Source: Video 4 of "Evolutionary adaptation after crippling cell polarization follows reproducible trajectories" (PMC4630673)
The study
The authors delete the polarity gene BEM1 in Saccharomyces cerevisiae (W303 background), let populations evolve for 1000 generations, and compare polarization in wild-type cells and reconstructed mutants. Yeast cells select an axis of polarity before they bud.

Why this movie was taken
It is the wild-type reference for a set of movies shown at the same image size and intensity values; the frames are labelled "wildtype". The cells express Spa2-Citrine (white on black), a fluorescent marker of the polarity site and the cytokinetic ring. Spinning disk confocal, 488 nm excitation, 200 ms exposure; each frame is a maximum projection of 7 z-planes 1 µm apart. Single panel, one frame every 2 min, 241 frames; the printed clock (hh:mm) runs from 00:00 to 08:00. Cells grow in a microfluidic channel with a constant supply of medium. No scale bar is seen in the frames supplied.

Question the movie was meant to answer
Where is Spa2-Citrine in wild-type cells, and how does its location change over time as mother and daughter cells grow and divide?

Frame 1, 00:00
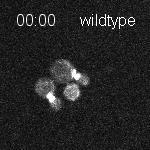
Budding yeast grow by choosing one spot on the cortex. The GTPase Cdc42 gathers there in its active form, helped in wild type by the scaffold Bem1, which holds Cdc42 near its activator Cdc24. Formins then assemble actin cables toward the spot, and secretory vesicles travel along them to build the bud. Spa2, a polarisome scaffold that works with the formin Bni1, joins this site. It is known to mark the presumptive bud site and then the bud tip, and to move to the mother-bud neck at cytokinesis, so Spa2-Citrine reports both where a cell is polarized and when it divides. This movie sets the normal rhythm against which *bem1*Δ and evolved cells can be judged.

Two mother cells, each with a smaller daughter, hold most of their concentrated Spa2 at the junction between them, while the daughters' far ends carry no comparable cap. Both pairs are therefore probably at or just past cytokinesis rather than in tip growth. In the upper pair Spa2 forms two abutting patches, perhaps one on each side of the division site, although a new polarity site beside the old neck could look similar. The third cell is round and unbudded with Spa2 spread throughout, consistent with G1 before polarization.

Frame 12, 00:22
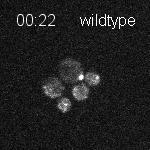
Both pairs finish dividing, and Spa2 is released from the division sites for use elsewhere. In the upper pair the two abutting patches move apart with the separating cells, one staying on each, which supports the earlier reading of two sides of one division site. The daughter's patch shrinks from about 00:14 and is gone by 00:22, when a weaker cluster sits at its opposite pole. Its mother keeps a compact patch facing the old neck, either a lingering remnant or a new bud site; no bud is clear yet.

The lower pair clears its neck between 00:08 and 00:12. Spa2 appears at that daughter's far pole at 00:10, as the neck empties, but disperses by 00:18. The unbudded cell forms a patch at 00:14, lacks one at 00:16, has one again at 00:18–00:20 and loses it by 00:22. These short-lived clusters are probably G1 polarity attempts, when Cdc42 can gather before the cell commits to budding. Small daughters are known to have a longer G1 than mothers (PMC2756959).

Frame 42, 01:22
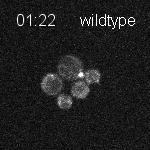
No cell makes a clear bud in this hour, so the group probably remains in G1, with polarity sites forming but not committing to growth. Almost every cell tests its cortex for only a few minutes at a time. The upper daughter's far-pole cluster is strong at 00:24, gone by 00:32 and back weakly at the same pole at 00:36 and 00:50. The lowest daughter gathers Spa2 at its outer edge on and off from 00:44 to 00:58 and loses it by 01:02. The round cell forms foci at changing places at 00:26, 00:40, 00:48 and 01:00, and the lower mother does so at 00:54 and 01:10. Most of these clusters vanish without a visible rival in the same cell, so simple competition for shared components is not shown. They fit better the fluctuating, wandering active Cdc42 described in haploid cells during the first part of G1, especially in daughters (PMC7328677).

The upper mother is the exception: its patch stays compact, with nearly constant brightness, beside the old neck throughout. An ordinary division remnant seems unlikely, since the daughter's cleared within minutes, yet a bud site should have produced growth. It could be a stalled site or a persistent aggregate. The pause may reflect slow recovery from loading or imaging stress, but neither is tested here.

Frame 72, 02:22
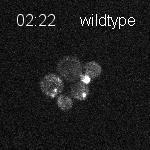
The upper mother has probably committed to budding: its Spa2 focus enlarges from about 01:52, moves outward from the mother's edge, and the old daughter is displaced as it does so. Spa2 likely fills a very small bud, where actin cables deliver membrane and wall material. The mother's body dims meanwhile, consistent with Spa2 being drawn into the bud, though bleaching could contribute. This favours a slow or stalled bud site over the aggregate or division remnant considered earlier. Its place beside the old neck fits axial budding, which haploid cells direct with landmarks such as Bud3, Bud4 and Axl2 (PMC10617600).

The other cells still search. The lower mother gathers Spa2 on its outer side at 01:38 and 01:44, forms a strong focus beside the upper mother at 02:00–02:02 that is gone by 02:04, then has two foci near its own daughter at 02:22. The upper daughter's far-pole cluster returns briefly, strongest at 01:28. In the round cell, weak clusters change position before one compact focus appears at 02:22, too new to show whether it will last. The lowest daughter shows only passing edge clusters, as expected for a small cell still in G1.

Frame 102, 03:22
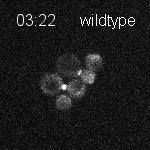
The upper mother completes bud growth and probably enters cytokinesis. Its bud enlarges while Spa2, packed into a compact mass until about 02:40, spreads and fades through the bud by 03:02. This fits the known switch from apical to isotropic growth promoted by mitotic Cdk1 (PMC7593642), with dilution contributing. Weak spots appear at the mother-bud junction from 03:18 and form a small focus at 03:22, where Spa2 is expected to join the division machinery as cells leave mitosis. Bud to neck took about 90 minutes from 01:52, which confirms that the persistent patch became a real bud site.

The lower mother now commits too, and fast. It loses its two foci by 02:24 and makes short-lived patches on the side facing the cluster's centre at 02:30 and 02:52, each gone within minutes. At 03:00 a broad crescent forms on that side, and by 03:04–03:06 it has condensed into one intense focus while the cell body dims. By 03:12 the focus projects beyond the cell edge, probably as a nascent bud. The few minutes from crescent to single focus, with the body dimming, fit positive feedback gathering polarity proteins from a shared pool.

The round cell's focus at 02:22 was not commitment: it is gone two minutes later. The upper daughter shows broad Spa2 enrichment at its far side at 03:22, perhaps early polarization.

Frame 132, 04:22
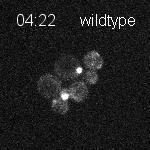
The upper mother divides and then starts a second bud. Spa2 concentrates strongly at the mother-bud neck by about 03:28 while the bud dims, which supports the earlier cytokinesis reading. From 03:52 the neck signal thins to a narrow bar while the mother tests other cortex: a cluster appears opposite the neck at 03:52–03:56, then patches form nearer the neck by 04:02. At 04:04–04:06 the mother condenses one bright focus just beside the old neck and her body dims. The neck bar stays with the daughter as a separate structure, weakens from 04:08 and is gone by 04:16, while the mother's focus persists to 04:22. Because both are visible together, the focus is a new site and not continued neck signal. It suggests axial budding, assembled about 45 minutes after Spa2 first reached the neck.

The lower mother's bud enlarges slowly, with its Spa2 still concentrated as in polarized growth. The bud's signal dips at 04:12 and recovers by 04:14, too brief to show a lasting loss of polarity.

The upper daughter's enrichment at 03:22 fades, so it was not commitment. Clusters in the round cell and lowest daughter remain short-lived.

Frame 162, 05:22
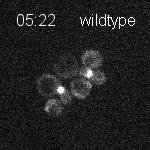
The two budding mothers now show opposite ends of the Spa2 cycle. In the lower mother, Spa2 forms a crescent at the far end of the bud at 04:42, marking its tip, then spreads through the whole bud by 04:52, as expected when growth turns isotropic. A small neck focus at 05:02 becomes intense by 05:12 while the bud dims, so Spa2 is probably redeployed from bud to neck for cytokinesis. The neck signal is still strong at 05:22; it first appeared about two hours after this bud was committed.

The upper mother's new focus moves steadily outward between its older daughters, and by 05:12–05:22 a dimmer bud body lies between mother and focus. This confirms a second bud with Spa2 at its tip. The mother's body stays dim, consistent with continued recruitment of Spa2 into the bud.

The round cell gathers Spa2 at its edge at 04:52 and loses it within minutes; a spot at 05:12 is equally brief and could belong to the round cell or to the bud touching it. The newest daughter's edge patch at 05:02 also disappears quickly.

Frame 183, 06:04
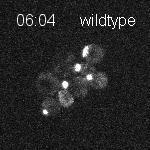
The colony now runs several cell cycles at once. The upper mother's second bud loses its tip focus by about 05:42, as Spa2 spreads through the bud. Spa2 then gathers weakly at the neck from 05:50 and jumps to an intense focus between 06:02 and 06:04 as the bud dims, so cytokinesis is probably beginning. The neck signal starts about 105 minutes after bud-site assembly near 04:06, somewhat slower than the first bud.

The lower mother divides and re-polarizes quickly. At 05:36 her neck focus broadens onto the mother's side, at 05:38–05:40 it is an elongated double structure, and by 05:42 the old neck is nearly clear while a compact focus remains beside it. That focus then persists on the dim mother, as expected for an axial bud site, while the daughter's body brightens.

The round cell finally appears to commit. Patches along its edge at 05:36 condense by 05:38 into one focus that lasts to 06:04, and its body dims as they do. The upper daughter's weak clusters keep changing position until a crescent starts at 06:02 and is strong by 06:04; the lowest daughter gains a compact outer focus at 06:02. Both may yet disperse. Cells with foci dim while unpolarized neighbours stay bright, favouring recruitment from a limited Spa2 pool over bleaching.

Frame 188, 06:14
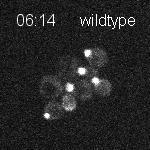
The upper daughter turns a broad polarity zone into a single site and probably commits to its first bud. Its Spa2 crescent contracts into one compact focus within two minutes, and by 06:14 that focus sits at the cell's outer edge, slightly proud of the dim body, like a nascent bud. Such focusing fits competition for a shared pool of polarity proteins, in which Bem1-Cdc24 feedback lets the strongest Cdc42 patch win; Cdc42 itself is not seen here. The lowest daughter's outer focus also persists throughout, unlike its earlier brief clusters, so it too is probably committing after a long G1.

The lower mother's newest daughter shows the contrast. It keeps Spa2 spread through its body, forms weak patches at changing places, and gains a small focus at 06:12 that is gone two minutes later, as expected before commitment. The upper mother's neck signal and the lower mother's and round cell's foci stay strong, so no completed division is evident yet.

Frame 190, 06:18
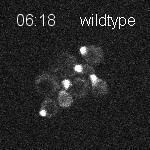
The committed cells hold their polarity sites, as expected once feedback has settled on one Cdc42 patch. The upper daughter's focus stays fixed at its outer edge. The lowest daughter's focus appears slightly larger at 06:18 while its body looks fainter, suggesting further Spa2 recruitment into a very young bud. The upper mother keeps its compact neck signal, so Spa2 has not yet been released from the division site.

The clearest change is in the focus assigned to the round cell. It lengthens at 06:16 and forms a wedge by 06:18, reaching along the edge of the brighter neighbouring cell. Spa2 may be spreading through a growing bud, or the neighbour may be forming its own patch, which the projection merges with the first; two more frames should help decide.

The lower mother's focus tapers toward its newest daughter, but too slightly to count as movement. That daughter still keeps Spa2 throughout its body, without a lasting site.

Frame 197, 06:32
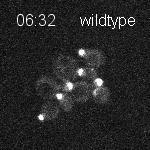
The lower mother's newest daughter breaks symmetry and probably commits to its first bud. Spa2 gathers at 06:20 on its edge nearest the mother's focus, becomes compact by 06:22 and stays there through 06:32, unlike the focus at 06:12 that vanished in two minutes. Its body, the brightest in the colony at 06:18, dims within about four minutes as the focus forms. Bleaching would not act so quickly in one cell, so the site is probably capturing a limited cytoplasmic pool, as expected when positive feedback lets one Cdc42 patch win.

The wedge at the round cell is better explained as two overlapping sites. Its main focus enlarges and shifts outward, probably as a young bud grows, while the brighter neighbour carries a separate edge patch that fluctuates and stands clear by 06:32. The neighbour has not yet committed.

The upper mother's neck signal shrinks, suggesting late cytokinesis, with Spa2 leaving the division site. The upper and lowest daughters and the lower mother keep their foci.

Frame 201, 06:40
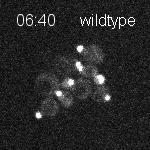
The round cell's brighter neighbour abandons one polarity site and rapidly builds another. Its weak patch facing the round cell's focus spreads out by 06:34, a broad crescent forms on its opposite, outer edge at 06:36, and by 06:38 this has condensed into one bright focus. The cell body dims as Spa2 concentrates there. This fits one Cdc42 patch winning the competition for shared components, so the cell is probably committing to bud, though the site has lasted only two minutes.

The upper mother's shrinking neck signal gains a second small focus at 06:38, and by 06:40 the two form a bright abutting pair. This could be a new axial bud site beside the old neck, or separate remnants on mother and daughter; the newcomer's rapid brightening favours new assembly.

The lower mother now shows a faint bud body behind its focus, with Spa2 briefly a curved cap at 06:38, supporting the earlier axial bud-site reading. The round cell's focus stays large, and the upper, lowest and newest daughters keep theirs.

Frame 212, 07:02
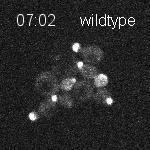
Two buds switch from tip growth to growth over their whole surface. In the round cell's bud, Spa2 still caps the outer end at 06:52, then spreads back until by 07:02 it covers a swollen bud. The lower mother's bud does the same: its body brightens from 06:54 while the tip shrinks to a small remnant. Mitotic Cdk1 is known to drive this apical-isotropic switch; here it follows bud-site assembly by roughly 75–85 minutes.

The upper mother finishes a second division and starts again. Of the abutting pair, the half at her new daughter's edge fades to a thin tail by 06:44 and is gone by 06:48. The newcomer that appeared at 06:38, on the mother's side, remains as one compact focus and brightens again by 07:02. It is therefore probably a new axial site on the dim mother, built while the last neck Spa2 was leaving. Her new daughter, with Spa2 throughout its body, shows brief edge foci at 06:48 and 06:58, as if searching in G1.

The neighbour's outer focus has now lasted over 20 minutes, supporting commitment. The upper, lowest and previously newest daughters' foci move outward, consistent with Spa2 riding the tips of growing buds.

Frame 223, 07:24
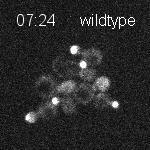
The two buds that had entered isotropic growth now complete the loss of tip polarity. The lower mother's bud loses its small Spa2 remnant by 07:06, and the round cell's bud evens out by about 07:12. Both then hold diffuse Spa2 and fade slightly, perhaps through dilution as they grow. Neither gains a neck focus by 07:24, so they have probably not left mitosis; the wait of 20 minutes or more falls within the roughly 10 to 35 minutes seen in earlier buds.

A younger bud, probably the lowest daughter's, starts the same switch. Its tip mass enlarges and becomes uneven from 07:12, and by 07:24 a bright outer cap grades into a dimmer bud body. That is roughly 80 minutes after its site appeared, which supports the earlier timing.

The other buds stay in tip growth with compact foci, one riding clearly farther from its mother. The upper mother's site also persists, without a distinct bud body. Her newest daughter gathers Spa2 along its edge beside that site at 07:08 and loses it by 07:10, another brief attempt. No new lasting site forms, and the mothers stay dim.

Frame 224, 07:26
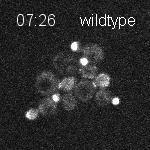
One of the two buds in isotropic growth, the round cell's, probably begins its return to the neck, as expected when a cell leaves mitosis and Spa2 joins the cytokinetic machinery. A short bar of Spa2 appears where this bud meets its large, dim mother, lying across the mother-bud axis as a division ring seen edge-on would. The bud itself still holds most of its diffuse Spa2, so redeployment has only started. If the bar persists, neck recruitment began roughly 25 minutes after Spa2 spread through the bud.

The lower mother's isotropic bud has a weaker streak at the edge facing that mother, in the right place to be its own neck. The colony shifts and looks sharper in this frame, so refocusing may help reveal both structures, and they need confirmation.

The younger bud, probably the lowest daughter's, continues its apical-isotropic switch, with Spa2 reaching more of the bud while its outer edge stays brightest. The other four foci remain compact, so those cells remain polarized.

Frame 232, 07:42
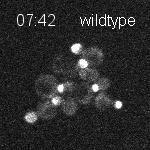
Both isotropic buds redeploy Spa2 to their necks, probably because falling mitotic Cdk1 activity at mitotic exit lets the polarisome join the cytokinetic machinery. The weaker streak at 07:26, between the lower mother and her bud, proves to be a neck: it becomes a focus by 07:28 and is intense by 07:32 as the bud dims. The round cell's bud keeps its diffuse Spa2 and faint bar until 07:32, then brightens at the neck and dims in the body by 07:36. Each switch takes only about four to six minutes, which favours capture of existing Spa2 over new synthesis. The necks load roughly 30 minutes after Spa2 spread through these buds, and both stay bright at 07:42, so Spa2 has not yet been released.

The lowest daughter's bud loses its outer cap, and Spa2 fills it almost evenly by 07:42, completing its apical-isotropic switch. Its nearest neighbouring focus, on the bud of the lower mother's daughter, gains a dimmer surround, perhaps starting the same change. The uppermost bud enlarges while still packed with Spa2, and the upper mother's site enlarges too, probably as her third bud grows.

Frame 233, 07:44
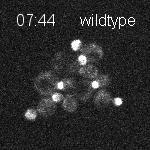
The colony mostly holds its state over these two minutes. Both recently loaded necks remain compact and bright, so Spa2 has not yet been released from the division sites, about eight to twelve minutes after they became intense. This fits the scaffold staying with the cytokinetic machinery while the ring closes and the septum is built, although neither process is visible here.

The clearest candidate for change is the small bud nearest the lowest daughter. Its Spa2 now lies mainly to one side, grading into a dimmer bud body instead of sitting in a central focus with a faint surround. This supports the suggestion that it is starting the apical-isotropic switch, but the bud may simply have turned or refocused as the whole colony shifted.

The lowest daughter's bud keeps Spa2 throughout, with no neck focus, so it is probably still in mitosis. The uppermost bud stays packed with Spa2, and the mothers remain dim.

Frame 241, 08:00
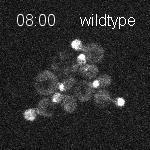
The younger buds move on from tip growth while the recent division sites stay loaded. In the small bud nearest the lowest daughter, Spa2 spreads through the bud from 07:46 and stays uneven to 08:00, which supports the apical-isotropic switch and makes simple turning less likely. The upper mother's third bud resolves at 07:52 into a bright cap over a dimmer body and keeps that form, as in tip growth. The bud of the upper mother's first new daughter carries its compact Spa2 farther from its own mother, as continued tip growth would.

At the lower mother's neck, the focus narrows by 07:58 and loses roughly a quarter of its signal between 07:38 and 08:00, probably as the first Spa2 is released, while the round cell's neck changes little. The lowest daughter's bud remains filled. A weak spot appears at its neck around 07:58 and is still faintly present at 08:00, perhaps the first sign of neck recruitment, though most Spa2 is still in the bud.

Across the movie, Spa2 repeatedly goes from transient G1 patches to one bud site, the tip, the whole bud and then the neck, fitting a shared pool redeployed through the cell cycle.

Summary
Wild-type yeast reuse one set of polarity proteins for budding and division. Spa2 is known to help formins organize the actin cables that deliver growth material. After the first divisions (by about 00:22), no clear bud formed until about 01:52, while short-lived Spa2 clusters came and went, probably as uncommitted Cdc42 polarity attempts in G1. The upper mother then committed beside her old neck, loaded the new neck at 03:18–03:28, built the next site at 04:06 and had a visible second bud by 05:12. The lower mother condensed a crescent into one site at 03:00–03:06 and loaded her neck at 05:02–05:12. From about 05:36 to 06:38, several more cells each settled on one lasting focus. In growing buds, Spa2 stayed at the tip, spread through the whole bud (06:52–07:12 in two), then reached the neck about 30 minutes later (07:28–07:36); in earlier buds this last step took about 10 to 35 minutes. Mitotic Cdk1 activity probably times both switches, but it was not imaged. At 08:00, cells occupy different stages, with tip-growing buds, evenly filled buds and loaded necks side by side.

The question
In wild type, Spa2 is diffuse or briefly clustered before commitment. It then forms one compact bud site, rides the bud tip, spreads through the enlarging bud and gathers at the mother-bud neck. It later leaves the neck, and the mother builds her next site beside it, as seen after the divisions at about 04:06, 05:42 and 06:40. The movie answers this clearly for the overall sequence: 00:00 shows necks, 03:22 a nascent bud beside a loading neck, 06:18 single foci, 07:24 tips and filled buds, and 08:00 reloaded necks. It answers only partly for exact timing, the budding pattern of daughters and some parentage, because projections overlap cells and neither outlines, septins nor nuclei are labelled.

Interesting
1. Cells dim as a focus forms, as in the lower mother (03:04), the round cell (05:38) and the lower mother's daughter, whose body fell by roughly 30% around 06:20–06:24. This may mean Spa2 is limiting and captured from the cytoplasm. Confidence is moderate, since maximum projections do not conserve total signal and foci saturate the display. Summed z-stacks, photoconvertible Spa2 and altered Spa2 dosage would test it.

2. Clusters repeatedly form and vanish before commitment, as in the round cell (00:26, 01:00, 02:22, 04:52). In other work Spa2 marks both winning and losing Cdc42 clusters, and competition ends in about 1.5 minutes in control cells (PMC4728132), so some contests would be missed at 2-minute intervals. Many clusters here fade with no rival in view, which fits better the wandering Cdc42 of early G1, attributed to delayed negative feedback (PMC7328677). The clusters are clear; their cause is uncertain. Faster imaging of active Cdc42 with Whi5 to mark Start, and repeating in *rsr1*Δ, would test it.

3. Time to commitment varied widely. The two original daughters and the round cell took about six hours, the upper mother's next daughter about 2.5 hours after its probable birth, and the lower mother's about 40 minutes. This could reflect slow recovery from loading or light, or birth size, which is known to set daughter G1 length (PMC2756959). Cells of the reconstructed quadruple mutant, filmed under conditions described as identical but every 3 minutes, formed lasting foci within about 40 to 75 minutes, so the early pause is not general to this setup. Confidence in the cause is low, with few cells. Pre-adapted cells, reduced illumination and size measurements at birth would separate these explanations.

